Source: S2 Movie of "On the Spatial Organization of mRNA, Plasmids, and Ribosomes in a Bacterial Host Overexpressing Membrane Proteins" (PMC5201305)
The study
The authors use fluorescence microscopy of single cells of the bacterium Lactococcus lactis to ask where overexpressed mRNAs sit, comparing mRNAs that encode membrane proteins (well or poorly produced) with mRNAs that encode cytoplasmic proteins.

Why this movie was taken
Fixed-cell FISH gives only a static view, so mRNAs were labelled in living cells. In strain LG010, nisin induces both the MS2 coat protein fused to GFP and codY mRNA carrying 12 MS2 binding sites, which MS2-GFP binds. codY encodes a cytoplasmic regulator of nitrogen metabolism and is the cytoplasmic-protein example in a set of similar movies of other mRNAs. Left panel: phase contrast (cells dark). Right panel: fluorescence in grey, taken to be MS2-GFP (the panel is not labelled); unbound MS2-GFP would also fluoresce. Live cells are imaged in widefield, normally on an agarose pad. The clock runs from 0 to 58 s over 30 frames, about 2 s apart. Scale bar 2 µm.

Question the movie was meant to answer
Where in the cells is the labelled codY mRNA signal, and how does it move, if at all, over about a minute?

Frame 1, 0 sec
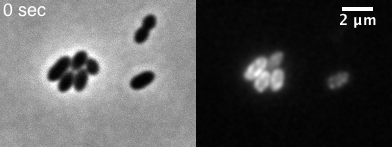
These *Lactococcus lactis* cells, short ovoid bacteria, have been induced with nisin to make two products at once: codY mRNA carrying twelve MS2 hairpins, and the MS2-GFP that binds them. With no nuclear envelope, ribosomes can load onto a bacterial transcript while it is still being made, and the compact nucleoid tends to keep polysomes in the DNA-poor cytoplasm around it and at the poles. CodY is a soluble protein, so its mRNA has no obvious need to be translated at the membrane. The movie asks where this message sits in living cells and whether it moves.

At the start, the cells differ greatly in signal. In the cluster of five, three cells are bright, one is dim and fairly even, and the smallest shows almost none; the constricted, dividing pair nearby is also dark. Induction or plasmid content probably varies between cells. In the bright cells the signal forms patches and an incomplete rim around a dimmer middle, while the isolated cell carries several separate spots. That fits mRNA kept out of the nucleoid, but DNA is not labelled here. Free MS2-GFP probably adds to the diffuse part, and widefield blur prevents assigning the rim to the membrane.

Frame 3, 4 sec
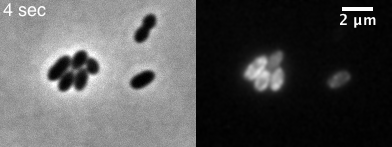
The labelled codY message is mobile, but not equally so everywhere. In the bright cell beside the smallest one, signal gathers into two patches on opposite sides by 2 s, then lies mostly toward one pole at 4 s. The isolated cell's spots also rearrange, and by 4 s two stand out in a smoother signal. In contrast, the brightest patch of all, on the long cell's flank against its bright neighbour, stays in place from 0 to 4 s; blur from that neighbour probably adds to it. The cells stay put and change in different ways, so focus alone is unlikely.

This speed fits large mRNA–MS2-GFP complexes, probably loaded with ribosomes: in E. coli, polysomes diffuse at about 0.02 µm²/s (PMC4488752), or roughly 0.4 µm in 2 s. Free MS2-GFP should spread across so small a cell within about a second, so it would not hold patches. The dim neighbour stays even, as expected if it contains mostly free protein. The long cell and its bright neighbour keep dimmer areas inside, so the message may shuffle around a region it tends to avoid, probably the nucleoid.

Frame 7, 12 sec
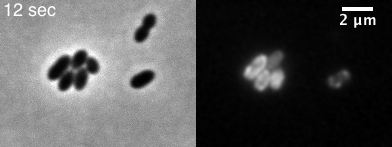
The codY message keeps redistributing in some places while one gathering lasts about 10 s, so exchange is fast but uneven across the cell. In the bright cell beside the smallest one, signal leaves the pole for a rim by 6 s, forms a band across mid-cell at 8 s, spreads out again at 10 s, and fills the middle at 12 s. Its bright neighbour keeps a clear rim, so focus alone is an unlikely cause. Message may be passing over or under the nucleoid, which widefield would project onto the centre, or the nucleoid itself may shift.

In the long cell, the flank patch seen from the start stays in place through 10 s while weakening, then gives way at 12 s to a nearly continuous rim with a new bright patch near the outer pole. A crowded DNA-poor pocket or a weak, reversible tether could have slowed its exchange.

The isolated cell rearranges most openly: one flank is nearly empty at 6 s, a bright spot sits on the opposite flank at 10 s, and two spots lie apart at 12 s. Such emptying suggests that much of its signal is in complexes rather than free MS2-GFP.

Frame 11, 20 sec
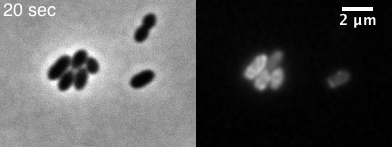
The codY message keeps exchanging between the cell edge and the interior, and its route may be set by the shape of the DNA. In the long cell, at 14 s signal crosses the cell, and at 16 to 18 s it separates two dim areas of unequal size. By 20 s the interior has largely filled, with only small dim gaps. A cell this long may hold two separating nucleoids, with a gap between them that mRNA–MS2-GFP complexes can enter, though DNA is unlabelled and chance clustering could look similar.

The cell beside the smallest one goes the other way. Its filled middle opens by 18 s, and at 20 s a band lies between two dim areas, so any exclusion of message there comes and goes. The neighbour's rim blurs and re-forms, then signal favours one pole at 20 s.

In the isolated cell, signal collects toward both ends at 14 to 18 s, leaving a weaker waist. At 20 s most of the cell evens out, but a bright spot remains at the pole facing the cluster. Poles can therefore hold message for several seconds while the rest mixes, and no neighbour's blur can explain this one.

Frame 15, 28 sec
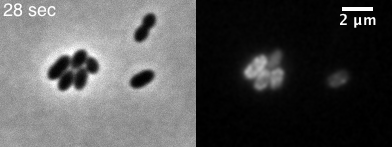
The codY message gathers briefly in one cell while a patch begins to form in another. In the cell beside the smallest one, signal fills the middle at 22 s, then gathers into a bright spot on the side facing its neighbour at 26 s. By 28 s the spot is gone, leaving an uneven rim with signal across the middle. A fixed aggregate should have lasted longer. More likely, several mRNA–MS2-GFP complexes drifted together, or came into focus, and then separated. In its neighbour, the rim clears and fills, and by 28 s a patch stands out at the pole facing the cluster's centre as the rest of that cell dims.

In the long cell, a large dim area sits in one half at 24 s while the opposite pole is filled, yet by 28 s that end holds the clearer dim area. Whole nucleoids probably do not move that far in 4 s, so my earlier two-nucleoid reading is weaker: dim areas may partly be passing gaps in the message. The isolated cell's polar spot stays bright through 24 s, then fades, and by 28 s a spot lies on one flank instead. The dim cell stays mostly even.

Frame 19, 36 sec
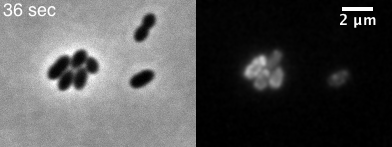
The codY message can linger at a pole while it keeps reshuffling elsewhere. In the cell between the long cell and the one beside the smallest, the patch at the pole facing the cluster's centre stays through 36 s while the rest of the cell weakens. Poles are usually DNA-poor, so mRNA–MS2-GFP complexes could collect there and leave slowly without binding anything, although a weak tether is possible. That cell has lost about 28% of its signal since 20 s, against about 5% in the long cell. Bleaching alone should take a similar fraction from both, so focus, or differences in loss and supply of MS2-GFP, may contribute.

In the long cell, a nearly complete rim surrounds an elongated dim interior at 34 s; two seconds later, signal is concentrated near the pole facing the dim cell and the dim area lies in the other half. That speed again suggests movement of the message rather than the whole nucleoid.

The dim cell now holds a compact spot at its outer pole from 32 to 36 s. In a cell with an otherwise even signal, this is probably one labelled message, or a few together.

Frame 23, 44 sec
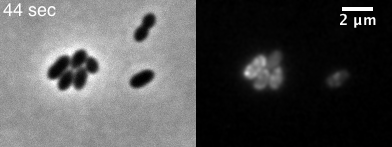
The codY message can stay concentrated at a pole for longer than I had seen. In the cell between the long cell and the one beside the smallest, the polar patch changes shape and is a little weaker at 44 s, but still stands out about 16 s after it formed. Slow exchange from a DNA-poor pocket would explain this, and a tether is still possible.

In the dim cell, the spot leaves the outer pole and moves inward: it lies just inside the pole at 38 s, near mid-cell at 40 s and in the inner half at 42 s, then is lost at 44 s. Steps of about 0.3 to 0.5 µm per 2 s fit a ribosome-loaded mRNA diffusing freely; in E. coli, polysomes at about 0.02 µm²/s (PMC4488752) would move some 0.4 µm in that time. It is probably one complex, though 2 s gaps leave its identity uncertain.

In the long cell, signal builds at the outer pole from 40 s and becomes a compact spot by 44 s; complexes have probably met there. The cell beside the smallest one keeps shifting its patches. The isolated cell holds a spot on one flank for most of 30 to 44 s, so slow exchange is not limited to poles.

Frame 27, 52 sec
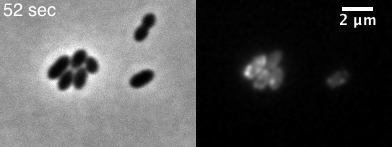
The codY message still reshuffles within seconds, but several sites now hold it for longer. In the long cell, the outer pole stays bright from 44 to 52 s: the spot stretches into a polar cap at 46 to 48 s, splits along the pole at 50 s and tightens again at 52 s. A second patch persists at the pole facing the dim cell. Both poles gaining signal fits complexes collecting in DNA-poor ends, although a weak tether would look the same.

In the cell beside the smallest one, a rim surrounds a dim interior at 46 s, then signal gathers on the side facing its neighbour at 48 s, stretches along that flank at 50 s, and forms a compact spot there by 52 s as the rest of the cell looks dimmer. A spot appeared on this flank at 26 s too. Chance meetings of mRNA–MS2-GFP complexes are possible, but a DNA-poor pocket or weak, reversible binding could favour the site. The neighbour's blurred light is too weak there to make such a spot.

The middle cell keeps its patch at the inner pole around a dim outer half. The dim cell again shows a faint spot toward its outer pole at 50 s, supporting a little labelled mRNA there.

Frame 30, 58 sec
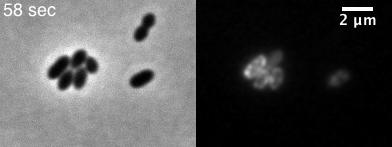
The codY message stays mobile to the end, but its densest patches now hold their sites. In the cell beside the smallest one, the flank patch that formed at 48 s stretches at 54 s, tightens at 56 s and is still there at 58 s, when a rim surrounds a dim interior and the adjoining edge of its neighbour is bright too. About 10 s at one site makes chance meeting alone less likely and favours a DNA-poor pocket or weak, reversible binding. Blurred light at the contact can contribute only part.

In the long cell, the outer pole stays bright through 58 s, about 14 s after its spot formed, while signal runs along one side and then breaks into interior patches. The middle cell's inner-pole patch also lasts to the end, about 30 s, widening into a band as the rest fills by 56 s and its outer half then reopens. The dim cell shows a faint spot near mid-cell at 54 s, then evens out.

Overall, the message shuffles through the cytoplasm, yet some patches near poles and edges outlast the mixing around them. Nucleoid exclusion may cause this, but only some cells keep a dim middle, so it needs a DNA label; slow exchange and weak tethering cannot be told apart here.

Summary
In these *Lactococcus lactis* cells, nisin induces codY mRNA and the MS2-GFP that binds its hairpins, so patches of fluorescence probably report labelled message over a haze of free protein. The message kept moving, while the cells showed no visible growth or movement. At 0 s, the bright cells held patches and incomplete rims around dimmer interiors. By 4 s most patches had rearranged, but one on the long cell's flank lasted to 10 s. At 12 s one interior had filled while its neighbour kept a rim. A flank spot formed at 26 s and was gone by 28 s. Later patches lasted longer: one at the middle cell's inner pole from 28 s to the end, one at the long cell's outer pole from 44 s, and one on the earlier flank from 48 s. In the dim cell a faint spot crossed from outer pole to inner half between 36 and 42 s. Large, probably ribosome-loaded complexes diffusing through crowded cytoplasm, with slow exchange at some poles and edges, would explain this. Signal fell in every labelled cell, partly through bleaching, but unevenly.

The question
The movie answers partly. The signal lies in patches, often near the cell edge and poles, but it also crosses or fills the interior. It clearly moves: patterns change between frames 2 s apart, and the dim cell's spot makes steps of about 0.3 to 0.5 µm. Gatherings last from 2 s to about 30 s. In companion movies of PS1Δ9 and SUT1 messages, bright, mostly polar foci stay almost fixed for tens of seconds, which codY patches mostly do not; bcaP message shows smaller spots near the edge and its persistence overlaps with codY. This argues against general stable anchoring, but weak tethering at some sites remains possible. It does not establish where the message sits relative to DNA or membrane, because neither is labelled and widefield blurs a cell this small. Without a control lacking MS2 sites, free MS2-GFP cannot be separated from bound, and 2 s sampling cannot securely follow single transcripts.

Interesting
1. Dim areas shift within a cell in 2 to 4 s (24 to 28 s, 34 to 36 s in the long cell), probably too fast for whole nucleoids. On average only the long and middle cells are dimmer in the middle. Some dim areas may be passing gaps in the message, or message lying over DNA. Shifting is fairly certain, the cause is not. Two-colour imaging with a DNA stain, in three dimensions, would test this.

2. Some sites hold message while the rest of the cell mixes, including a flank of the isolated cell for much of 30 to 48 s, where no neighbour adds blur. Retention is fairly certain; whether a DNA-poor pocket, weak binding or clumping of messages causes it is not. Longer, faster movies of isolated cells could compare dwell times with simulated diffusion around a labelled nucleoid.

3. Neighbours differ sharply: the smallest cell and dividing pair stay nearly dark, and the dim cell is mostly even. They also fade differently: the long cell keeps about 79% of its signal, its two bright neighbours 53 to 57%, the dim and isolated cells about two thirds. These differences are certain; uneven induction, plasmid loss, focus, or uneven supply and loss of MS2-GFP are guesses. A constitutive reporter and single-cell codY FISH would test the first two, and a second fluorescent protein imaged alongside would test focus.

